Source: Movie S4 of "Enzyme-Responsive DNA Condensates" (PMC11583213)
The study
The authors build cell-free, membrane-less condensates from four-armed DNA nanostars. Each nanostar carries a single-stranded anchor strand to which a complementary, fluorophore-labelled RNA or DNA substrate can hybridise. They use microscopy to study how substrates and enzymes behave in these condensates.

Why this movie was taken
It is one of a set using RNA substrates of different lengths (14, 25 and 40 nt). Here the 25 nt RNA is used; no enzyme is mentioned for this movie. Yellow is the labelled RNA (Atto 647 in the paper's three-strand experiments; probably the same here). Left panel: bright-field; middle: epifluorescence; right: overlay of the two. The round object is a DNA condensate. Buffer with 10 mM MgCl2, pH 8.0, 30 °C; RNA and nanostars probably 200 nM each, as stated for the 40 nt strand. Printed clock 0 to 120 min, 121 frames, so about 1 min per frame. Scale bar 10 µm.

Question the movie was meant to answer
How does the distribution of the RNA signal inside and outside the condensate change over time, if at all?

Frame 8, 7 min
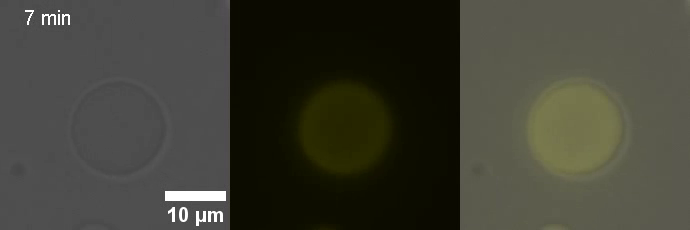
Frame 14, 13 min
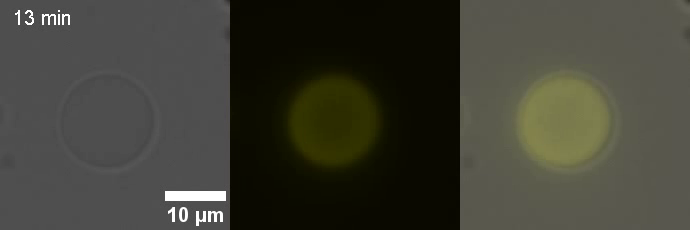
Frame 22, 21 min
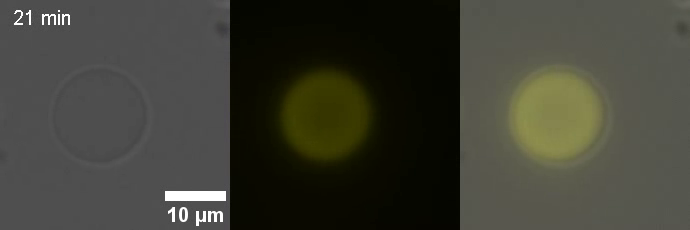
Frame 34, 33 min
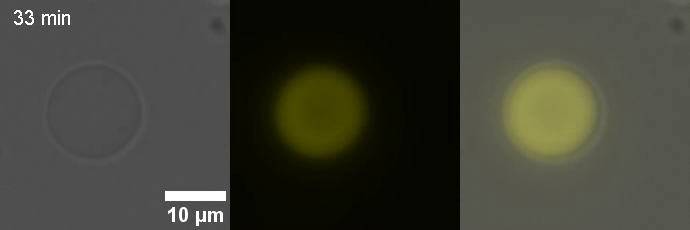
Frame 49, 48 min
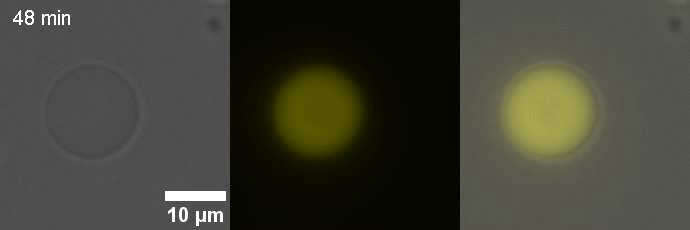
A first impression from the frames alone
The closing ring speeds up toward the centre and roughly follows diffusion-limited shrinking-core kinetics. Seen (ring positions from the notes): about 5.7 µm from the centre at 7 min, 5.1 at 21, 4.1 at 33, 3 at 48, closed by about 59 min, with the core still brightening to about 66 min. The inward speed therefore rises from about 0.04 to 0.08 µm/min and then to about 0.2 µm/min or more. Inference: with x the ring radius divided by about 7.5 µm, 1-3x²+2x³ gives about 0.15, 0.24, 0.43, 0.65 and 1, which rises approximately with time. This is the standard law for a reactant crossing an already reacted shell to reach a shrinking unreacted core. A constant-speed planar-like front fits less well. A fall in free RNA should slow the front, yet it accelerates, so spherical convergence seems to dominate late. Few points and a shallow dip limit confidence.

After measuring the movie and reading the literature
Dim core closes inward; optics exaggerate its speed-up
In one DNA droplet filling with 25-letter RNA, the bright ring appears to race faster towards the centre, but in five of six optical corrections tried the speed-up disappears, and the ring's timing cannot show which transport step sets the pace.

Two limits come first. Closing time against droplet radius, the test that would separate the mechanisms, cannot be run: each movie opened shows one measurable droplet. And a model with no front at all reproduces the ring positions. The mechanism is therefore untested.

What is seen: 25 nt RNA loads the rim of one DNA droplet before its centre. The bright ring lies at 5.65 µm at 7 min, 4.10 at 33, 2.96 at 48, and is gone from 60 min. Apparent speed is 0.06-0.07 µm/min from 10 to 40 min, then 0.10 and 0.14. The first reader's numbers hold. Bright-field shows no swelling, and nothing saturates.

The interpretation is weaker. This is widefield imaging with a dry objective, so each image sums light from a whole sphere. A blur model calibrated on the final frames shows the intensity peak sits inside the true front near the rim and vanishes while the unfilled core is still about 2 µm in radius. Slow start and fast finish are partly built in. After correction, acceleration is not positive in 5 of 6 settings; one keeps about half of it, and two overshoot to negative, so the correction is uncertain. A 60%-loaded contour still speeds up after 47 min. With optics included, shrinking-core and constant-speed laws tie at 0.09 µm; without optics, constant speed fits at least as well over 7-48 min, contrary to the first reader. The dip is too shallow early for either an empty core or frontless filling.

The closing ring repeats in 3 of 3 other loading movies; the shrinking-core law fits in 0 of 3. In the one 40 nt and the one uracil DNA droplet, acceleration survives in 6 of 6 settings each, and mixed fits favour 70-80% supply control, plausible at 1:1 RNA to anchors. One droplet per strand cannot separate strand from experiment.

The paper reports the inward front, shows the 25 nt ring in S5b and plots curved fronts for other strands in S2 and S7. Its 25 nt maps in S10 are from enzyme-driven reconfiguration, not this loading. The nearest study opened already reports a linear front with end-stage acceleration in DNA condensates; the group's 2022 work models spherical binding fronts.

Verdict: a real ring, a speed-up probably exaggerated by optics, and a mechanism these data cannot select. Confocal profiles of many droplets of different radius in one well, with excess and stoichiometric RNA, would decide.

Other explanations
1. Diffusion-limited shrinking core (first reader's reading): about 30% as main control in this droplet; can overlap the best explanation. For: fits with a plausible start (t0 -3 min, tau 69, rms 0.09); uptake fits (rms 0.013), but so do constant speed (0.012) and an exponential (0.014). Against: before optics constant speed fits as well or better (7-48 min BIC -227 against -199 to -212); poor in 40 nt (0.42-0.53 µm), uracil DNA (0.54-0.84) and 14 nt (0.37-0.47); core not empty early (10-25% of final, blur-dependent).

2. Frontless Fickian filling with slowly rising supply: about 20%, raised after a new test. For: reproduces ring positions with rms 0.14 µm (R²/D 300 min, supply time 80 min), so a closing ring is no proof of a front. Against: it predicts too deep an early dip (1.50 at 3 min against 1.15 seen) and too shallow a later one (1.03 at 41 min against 1.09). A sharp empty core also fails on dip depth, so the dip favours something in between, or extra haze.

3. Supply-limited filling (1-x³): about 5% alone for 25 nt. Against: misfit 0.75-1.06 µm with a start no earlier than -20 min. For 40 nt and uracil DNA, mixed fits prefer 70-80% supply control; RNA and nanostars are 1:1 at 0.2 µM.

4. A genuine convergence speed-up at the end, as in published fronts: about 30% as a small addition; 1 of 6 settings and the 60% contour allow it.

5. Drift, swelling, saturation: under 5%. A slow focus shift is not excluded.

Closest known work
Nearest: PMC12373509 (opened, passages read). Oligonucleotide fronts in ssDNA condensates, confocal, advance linearly with end-stage acceleration, attributed to fronts from all sides meeting and the shrinking surface. Same: inward binding front, near-constant speed, late convergence speed-up. Different: polymer condensates, about four-fold swelling, ultrasharp high-intensity front, 2 µM invader.

PMC9523701 (opened, passages read). Same group; oligonucleotide fronts in spherical amphiphilic DNA condensates, confocal I(r,t) maps fitted with a reaction-diffusion model with D, k_on and exchange rate k_in; D about 1e-8 to 4e-7 cm²/s is the main speed parameter. Different: excess DNA strands, minutes rather than an hour.

Left as new: only that, in nanostar condensates at 1:1 supply, one 25 nt droplet lacks the acceleration that survives in one 40 nt and one uracil DNA droplet. The 1-3x²+2x³ law is textbook (established knowledge). Other searches found nothing closer.

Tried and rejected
Sharp empty-core shell: rms 2.0-2.8 grey levels at 3-33 min against 0.85-1.2 for two-level loading; predicted ring/centre 1.5-2.2 for true fronts at 4.8-7.2 µm against at most 1.18 seen. Uniform filling: rms 3.7-6.6 before 41 min. Supply law with free start: needs about -100 min. Uptake curve as discriminator: laws tie. Planar square-root front: worst in every window. 

Withdrawn from my first version: that frontless diffusion has the wrong timing. That held only for fixed supply; with rising supply it matches the ring positions. 

Background as free RNA: confounded by droplet glare. Blur was calibrated on 25 nt only and scaled to other movies. Scripts failing or printing nothing were redone.

